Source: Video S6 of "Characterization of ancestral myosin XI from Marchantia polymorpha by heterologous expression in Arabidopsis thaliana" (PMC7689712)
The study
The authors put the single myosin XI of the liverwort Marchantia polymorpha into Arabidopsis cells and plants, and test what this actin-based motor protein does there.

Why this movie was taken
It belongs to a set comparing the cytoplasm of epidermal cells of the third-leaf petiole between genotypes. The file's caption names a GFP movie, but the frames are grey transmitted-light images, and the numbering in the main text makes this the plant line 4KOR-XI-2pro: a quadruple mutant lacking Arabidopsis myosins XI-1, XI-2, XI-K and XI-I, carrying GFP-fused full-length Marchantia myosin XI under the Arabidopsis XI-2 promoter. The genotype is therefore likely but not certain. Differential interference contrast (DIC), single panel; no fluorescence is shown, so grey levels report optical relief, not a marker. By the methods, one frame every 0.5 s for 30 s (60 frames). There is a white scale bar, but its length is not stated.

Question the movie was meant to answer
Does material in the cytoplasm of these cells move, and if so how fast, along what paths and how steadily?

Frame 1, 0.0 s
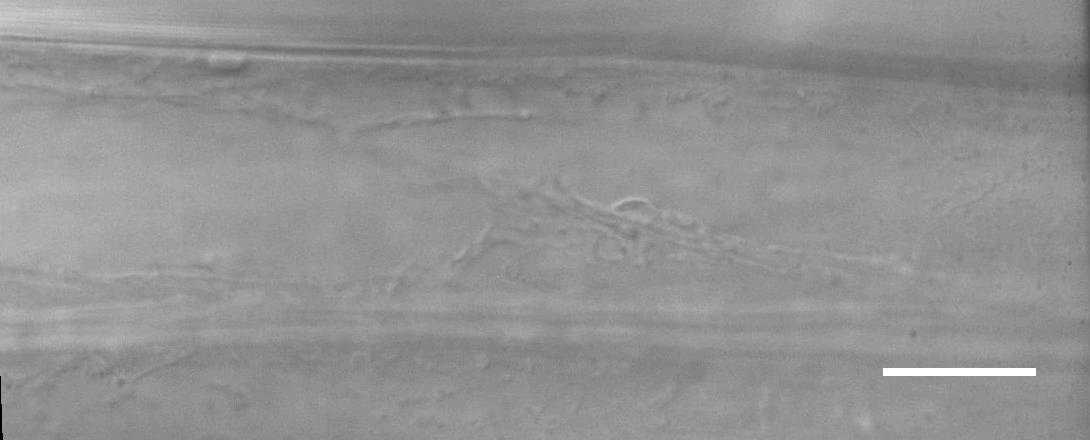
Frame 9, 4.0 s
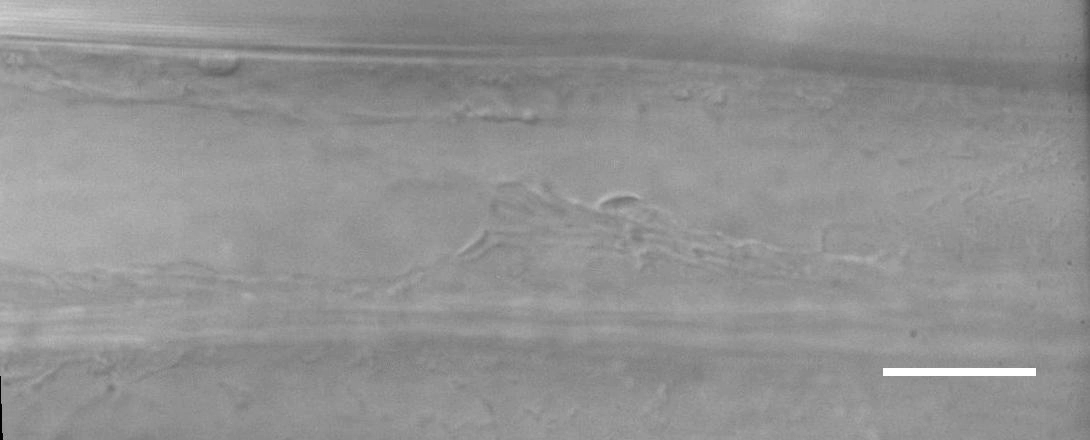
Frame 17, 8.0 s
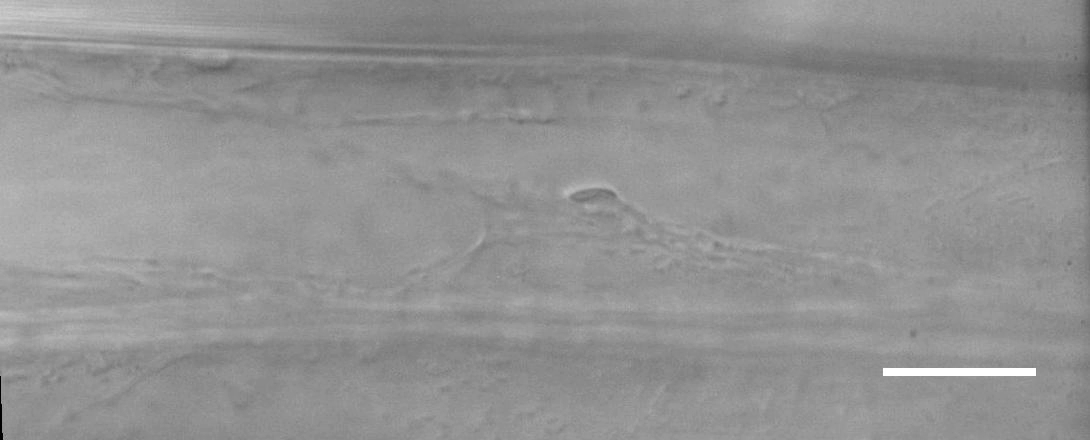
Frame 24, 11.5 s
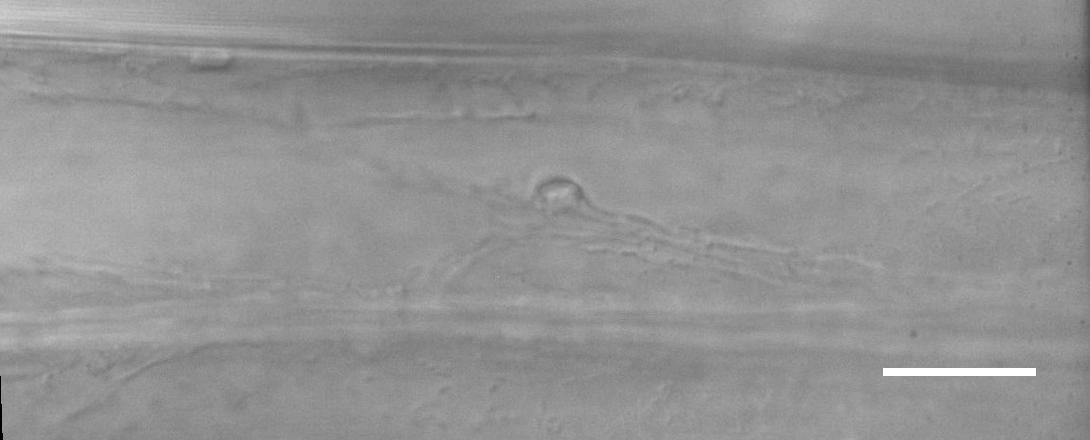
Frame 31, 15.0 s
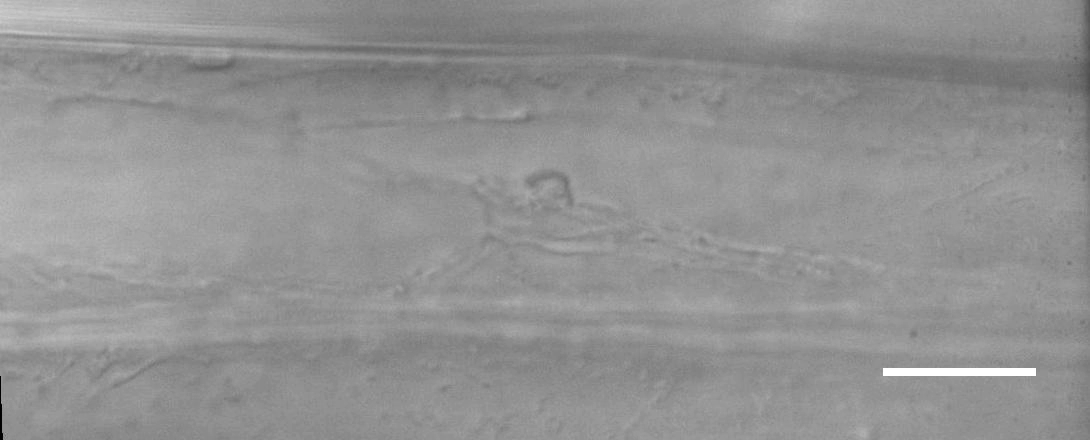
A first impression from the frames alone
The large body runs when its strands are smooth and stalls when they are granular or cross-linked. Seen: the body creeps beside granular strands before about 5.5 s and is fastest at about 8-11 s, when they draw out smooth. It nearly stops as the junction sharpens and a cross-link appears at about 14-15 s, then resumes as that link fades at 15.5-18 s. It stalls at 19-22.5 s as the arch opens into a mesh, then creeps and runs as the mesh resolves at 25-29.5 s. Inference: network state may gate transport of large cargo, with cross-links acting as brakes and aligned bundles as open track. The reverse is also possible, since a stalled load could pile up cytoplasm. The earlier notes list these events but do not connect them. There are only about three cycles in one cell, and focus changes also alter strand texture.

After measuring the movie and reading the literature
Organelle moves in bursts; strand link not shown
One large organelle in one plant cell creeps, runs and stalls, but measurements do not show that the look of the strands around it sets its speed, and the one clear "cross-link" brightens only after the organelle has slowed.

Two limits come first. This is one body in one cell with three near-halts, and the texture measures respond only modestly to added granules. Repeats, labelled actin or ER, and depth stacks cannot be had from these files.

Plant organelles ride actin tracks using myosin XI and are known to move in fits and starts. The first reader proposed that one large body runs when its strands look smooth and stalls when they look granular or cross-linked.

The uneven movement is real. Side walls do not drift lengthwise, and the kymograph shows creep, run, slowdown, slower run, stall and final run. With the 10 um bar the body creeps at 0.22 um/s, runs at 0.70 um/s from 5.5 to 11 s, slows almost to a halt at 12-13 s, stalls at 18.5-22.5 s (0.12 um/s) and ends at about 0.36 um/s. It also slips back near 2.5-4 s. One body tracked in the quadruple knockout barely moves. That agrees with myosin-driven movement but does not test it here. Its size suggests a plastid; nothing labels it.

The coupling is not shown. Of six pairings the reader listed, two fit, one is mixed and three do not. Strand alignment has the predicted sign (r about 0.47), but matched random signals do as well in 14-17% of trials, and r falls to 0.23-0.29 without the one main run. Granularity and branching show no link at the same moment.

The order of events speaks against the cross-link as a brake, in the one case seen. The body starts slowing at 11 s and is slowest at 12.5 s; the link brightens from 12.5-13 s and peaks at 15 s, with the body moving again. The front halts, the rear catches up and the body arches, so the link might be a consequence. That is untested.

Some measurements favour the reader. Alignment rises just before the main run, it declines before the 18.5-22.5 s stall, and granules under the body increase around the 2.5-4 s halt and just before the stall. None of the corresponding correlations with texture leading beats chance, but a modest link stays possible. The body's change from lens to ring also implies tilt or depth movement, which alters texture.

The paper gives mean streaming speeds and static actin alignment, not this. That bundled actin favours faster runs, and that motors reshape bundles, is published, as are variable epidermal chloroplast speeds near 0.4 um/s. I conclude: probably ordinary stop-and-go movement, with gating unsupported.

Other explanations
1. Strand state gates transport (first reader). For: positive coherence r, main stall at lowest coherence, texture changes before the run and before the main stall, granules under the body at the 2.5-4 s halt. Against: slowdown at 12-13 s occurs in nearly the most aligned strands and before the cross-link brightens; while coherence fell from 12.5 to 15.5 s the body sped up; nothing beats surrogates. About 12%.
2. Reverse: a stopped load reshapes strands. For: cross-link peaks about 2.5 s after the minimum; coherence fits slightly better with speed leading (-2.5 to -4 s, p = 0.39-0.48); body arches as its front stops. Against: one event, not significant; energy fits the other order. About 10%.
3. Focus or tilt produces the apparent texture and speed changes. For: body turns from lens to arch to ring, bright rim falls from ~30 to ~18 grey levels; upper wall band shifts 2.6 px vertically; wall sharpness r = -0.31 with speed. Against: static speck and lower wall are steady (r = 0.18, 0.06). Local depth movement is untested. About 8% as main cause.

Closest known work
Nearest: PMC13680970 (opened in part): N. benthamiana epidermis; recruiting myosin to mitochondria increases actin bundling, and it argues bundling favours faster, longer linear movement, citing Akkerman 2011. Same: track bundling tied to organelle speed, with transport also reshaping actin. Differs: labelled organelles and actin, many cells, no time course of one body.
PMC10726010 (opened in part): plastids move in tandem with ER; epidermal chloroplasts average 0.39 +/- 0.15 um/s, variable. Same: speed range. Differs: labelled plastids/ER, no texture gating in passages read.
PMC2504477 (opened in part): fast organelles follow transvacuolar actin cables; fine cortical mesh probably for short-distance transport; its reference list includes Nebenfuhr 1999 stop-and-go Golgi movement. Same: track type and speed. Differs: no within-cell time correlation.
PMC7689712 (source, opened): see above.
PMC4033215 (not opened): myosin-dependent ER remodelling.
Left as new: only the order "slow first, cross-link later" in one event, not enough for a finding.

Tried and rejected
Fixed and body-following regions with four texture indices, lags to +/-5 s and phase-randomised surrogates: no robust link. First texture script crashed. Tile test in four DIC movies: low sensitivity; between-tile r of -0.6 to -0.8 (more aligned tiles slower, opposite to the claim) probably reflects static walls and is not interpreted. Small upper-left body: tracking failed (match ~0.65). First crops and kymograph missed the body, redone. Tracking windows were hand-seeded; automatic edges agree on main phases except the right edge at 11-12.5 s, where the body changes shape. Cross-link brightness was measured in one fixed box, so a link elsewhere or out of focus would be missed. On rechecking I withdrew my earlier statement that strands were unchanged at the 2.5-4 s halt.

